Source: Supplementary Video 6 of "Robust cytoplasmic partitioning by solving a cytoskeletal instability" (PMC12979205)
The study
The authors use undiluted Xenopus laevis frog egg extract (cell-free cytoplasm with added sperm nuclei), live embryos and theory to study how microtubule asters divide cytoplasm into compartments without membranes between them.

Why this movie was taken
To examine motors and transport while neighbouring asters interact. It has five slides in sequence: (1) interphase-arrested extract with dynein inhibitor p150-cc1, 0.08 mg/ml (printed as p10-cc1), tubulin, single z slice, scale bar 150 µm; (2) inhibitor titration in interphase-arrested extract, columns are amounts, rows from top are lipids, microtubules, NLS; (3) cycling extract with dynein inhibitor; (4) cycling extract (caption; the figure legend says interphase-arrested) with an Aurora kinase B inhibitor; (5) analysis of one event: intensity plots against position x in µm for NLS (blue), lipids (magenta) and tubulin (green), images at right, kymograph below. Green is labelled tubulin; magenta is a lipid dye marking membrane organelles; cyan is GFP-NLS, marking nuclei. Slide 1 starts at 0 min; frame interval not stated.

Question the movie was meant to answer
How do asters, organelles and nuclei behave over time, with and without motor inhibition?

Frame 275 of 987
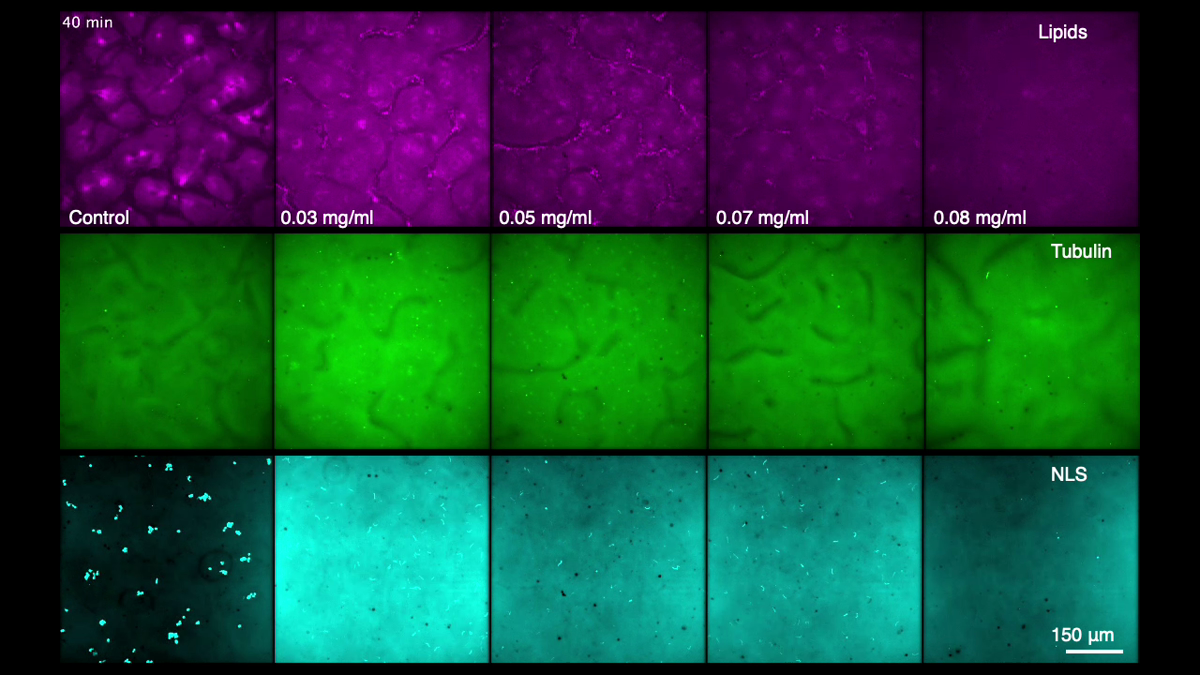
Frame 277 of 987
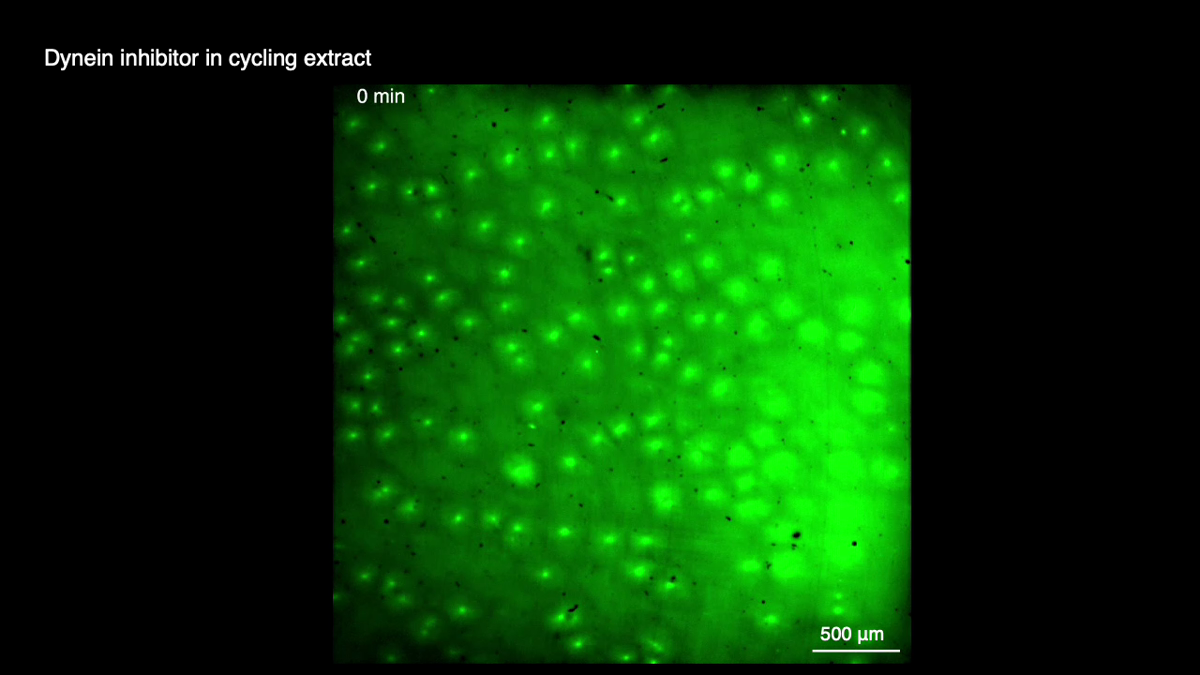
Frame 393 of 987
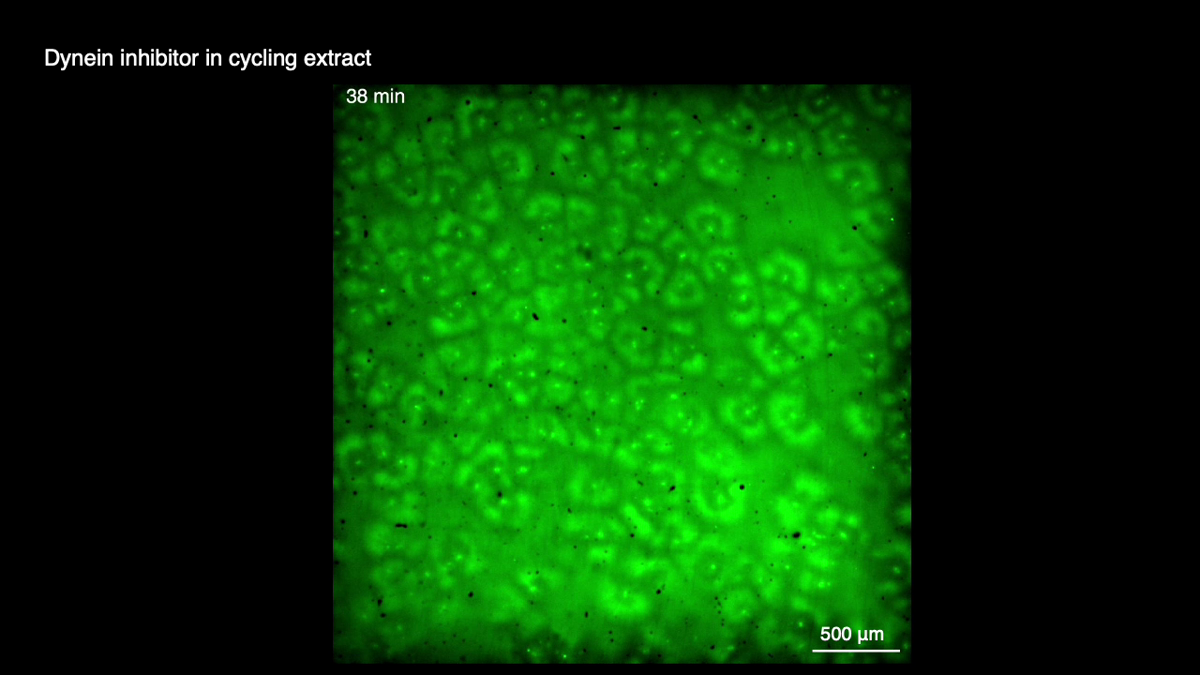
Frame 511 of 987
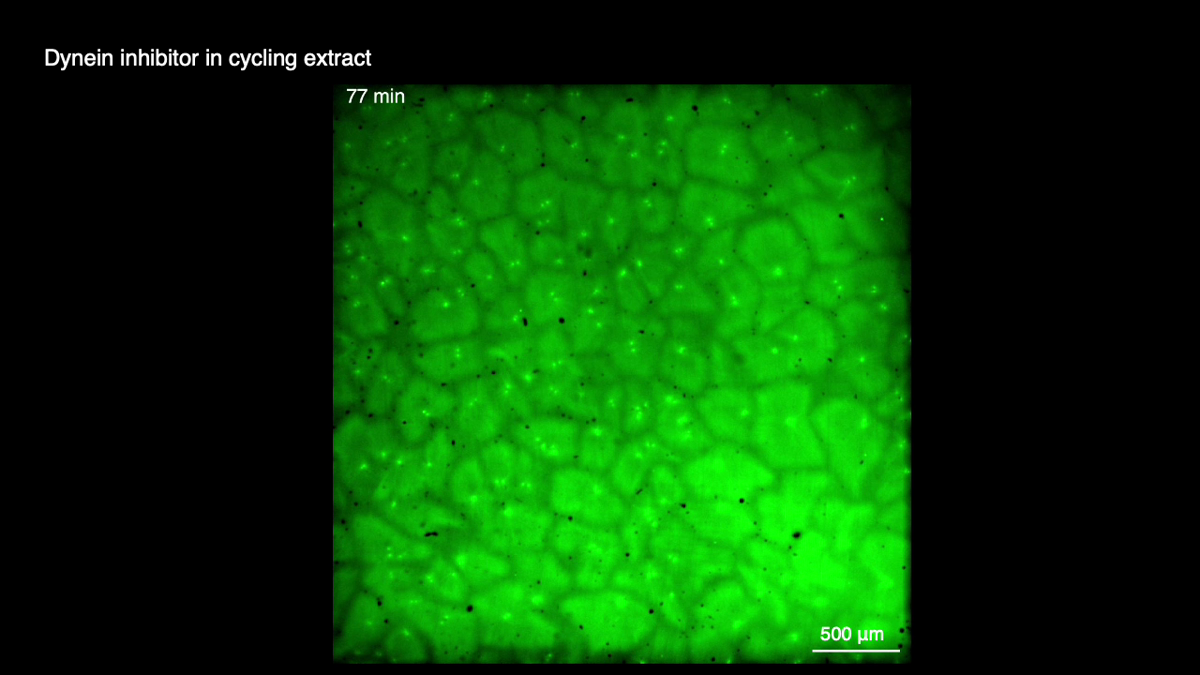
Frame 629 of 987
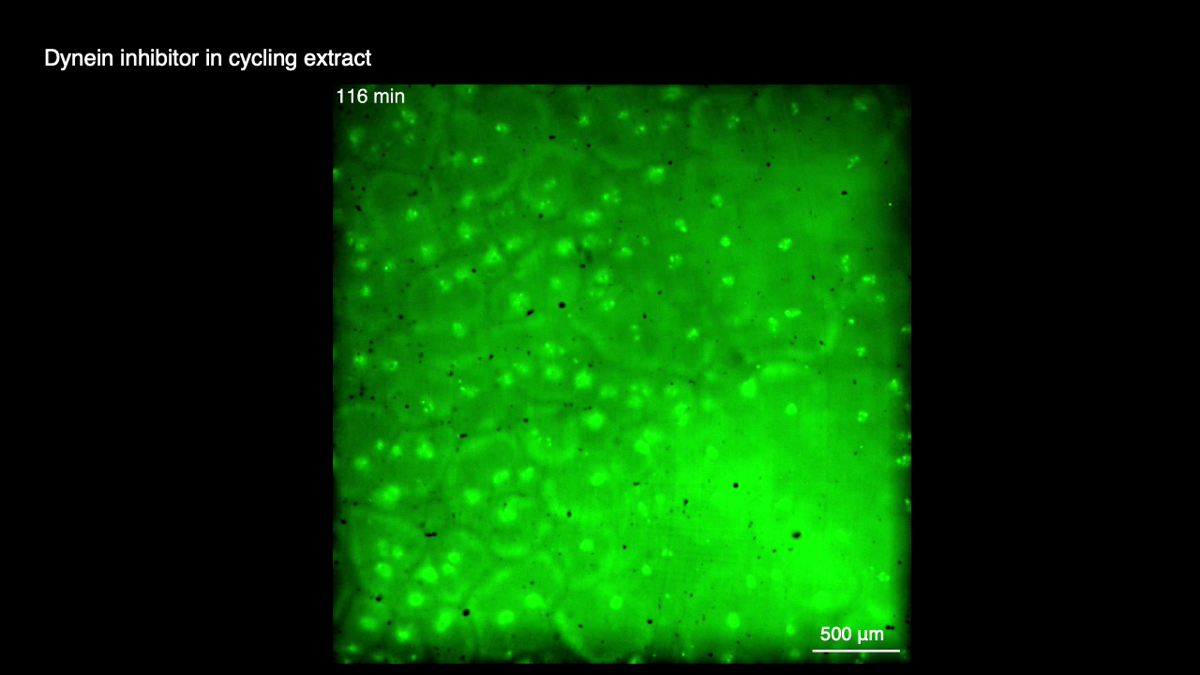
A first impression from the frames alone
Gaps beside asters hold less tubulin than cytoplasm with no asters. From about 38 to 50 min the gaps look darker than the smooth aster-free patch, which acts as an internal reference for mostly unpolymerised tubulin. If a border were only a place where microtubules are absent, it should match that patch. The gaps therefore seem depleted of total tubulin, probably because growing arrays draw soluble tubulin from their surroundings or contract and pull material inward. Depletion could then help stop neighbours meeting, in addition to local trimming at antiparallel overlaps.

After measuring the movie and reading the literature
Growing microtubule arrays drain tubulin from neighbouring cytoplasm
In one frog egg extract sample, the dark gaps between growing microtubule arrays hold about a fifth to a quarter less tubulin signal than nearby array-free cytoplasm, but the gaps later fill in and nothing shows that this loss keeps arrays apart.

The cause is inferred, not tested: the dye reports total tubulin, nothing here separates dimers from polymer, and no inert dye was imaged in this same sample. What is seen is narrower but firm, in one movie around one array-free patch.

As arrays grow, cytoplasm that becomes the dark lanes loses tubulin signal relative to the patch. With lane pixels fixed and each compared with its own earlier level, raw values fell below 0.95 in 45 of 46 blocks at frame 415, against 1 of 46 before growth; the median reached 0.74. Flat-fielded and raw gap/patch ratios agree at 0.77 and 0.76 at frame 421. The first reader's observation stands. The mask was picked at frame 421, so the depth there is somewhat favoured, and the patch brightens by about 10%, which explains part of the contrast.

At edges facing the patch, where no neighbour is present, flat-fielded profiles dip below the patch on 9 of 13 rays, against 3 of 13 earlier, and front and dip moved inward together on 6 of 13. The raw version does not show this (4 of 11 to 5 of 11), so the travelling trough is less certain than the gap deficit.

Compact mitotic structures have no halo at frame 331, which speaks against sharpening. In the arrested titration, GFP-NLS changes by 0.5-1.9% where tubulin falls 13-25%, in 9 of 9 panels. Thinning or crowding is therefore unlikely, with the caveat of a different sample.

Elsewhere the effect is partial: dips at 18 of 50 and 14 of 50 asters in the two panels of Video 10, above random positions (7% and 16%), and a shallow one around a single aster in Video 14, 3 of 13 rays below 0.95.

Consumption of soluble tubulin by growing arrays is the simplest account. However, the in-plane signal does not balance (regional mean 1.04 to 0.91 to 1.10 of the patch), so exchange with other depths, focus or display changes contribute. Inward contraction was not tracked.

That depletion keeps neighbours apart is not supported. The closely tracked south front kept advancing at about 4 um/min, lanes recovered to patch level by frame 481, and the authors report invasion under dynein inhibition.

The source paper prints this sample but does not measure the deficit in the passages and figures opened; its model names nucleators as the depleted resource. Pelletier and colleagues already describe the growing aster edge as a line of depleted soluble tubulin. What remains new is a measured case with an array-free reference: useful as a caution that border brightness is not a neutral zero.

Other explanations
1. Uneven illumination. Against: fixed-pixel paired raw test, 45/46 blocks. For: raw rays do not show the trough (4/11 to 5/11), so this remains possible for the edge result. Under 3% for the gaps, about 10% for the travelling trough.
2. Sharpening or background-subtraction halo. Against: no halo at frame 331. About 4%.
3. Thinner layer or organelle crowding in gaps. Against: NLS -0.5 to -1.9% against tubulin -13 to -25% (9/9 panels); lipids within about 2.5% in the same columns and frames up to 275. Caveat: other sample, arrested; the NLS deficit is small but mostly above its null. About 5%.
4. Contraction or polymer sliding sweeps a moat. For: other motors remain active and flow was not tracked. Against: fronts moved outward into the patch in 6/13 rays. About 10%.
5. The patch is not neutral (haze, imported tubulin, unseen microtubules). For: it brightens about 10% and the plane does not balance. Against: the paired fall to 0.74 is larger; moats occur in Video 10 above random. About 12%.
6. Trimming at antiparallel overlaps only. Cannot explain a gap below array-free cytoplasm, or flat-fielded dips at neighbour-free edges; may still act at contacts, not tested.

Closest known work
Nearest: PMC7759381 (Pelletier et al., eLife 2020), opened at keyword passages. Fig. 7 caption: the growing aster periphery is the kymograph line "where soluble tubulin is depleted upon incorporation into the growing aster". Same: frog egg extract, growing aster edge, same interpretation. Left as new: only the measured comparison of gaps with an array-free patch in dynein-inhibited cycling extract, its timing and recovery, in one sample.

PMC5207775 (Ishihara et al., eLife 2016), opened at keyword passages: carrying capacity described as consistent with local depletion of nucleation factors; feedback type does not affect front speed. Differs: no measured tubulin trough in the passage read, and it argues against depletion setting front advance.

PMC12516129 (acentrosomal asters in compartments), abstract opening only, not opened: no tubulin balance there.

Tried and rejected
Raw ray test around the patch: no real change in count (4/11 to 5/11); kept as evidence against.
Fixed-threshold ray test: fronts were mis-assigned inside the patch; replaced by peak-based rays, three of which still end on weak inner features.
Flat field from mitotic frames distorts the left and lower right; only the region near the patch was used.
First gap script failed, rerun. Fixed-coordinate profiles in Video 10 missed aster centres; strict isolation left one aster per panel.
Crowded edge-distance profiles in Video 5 are biased by local normalisation.
The 0.03 mg/ml NLS panel was too bright (mean 200-221) and was omitted from the null test.
AurkA-bead asters lie on a steep illumination dome and were not measured.
Searches 30, 31, 34-36 found no closer paper.

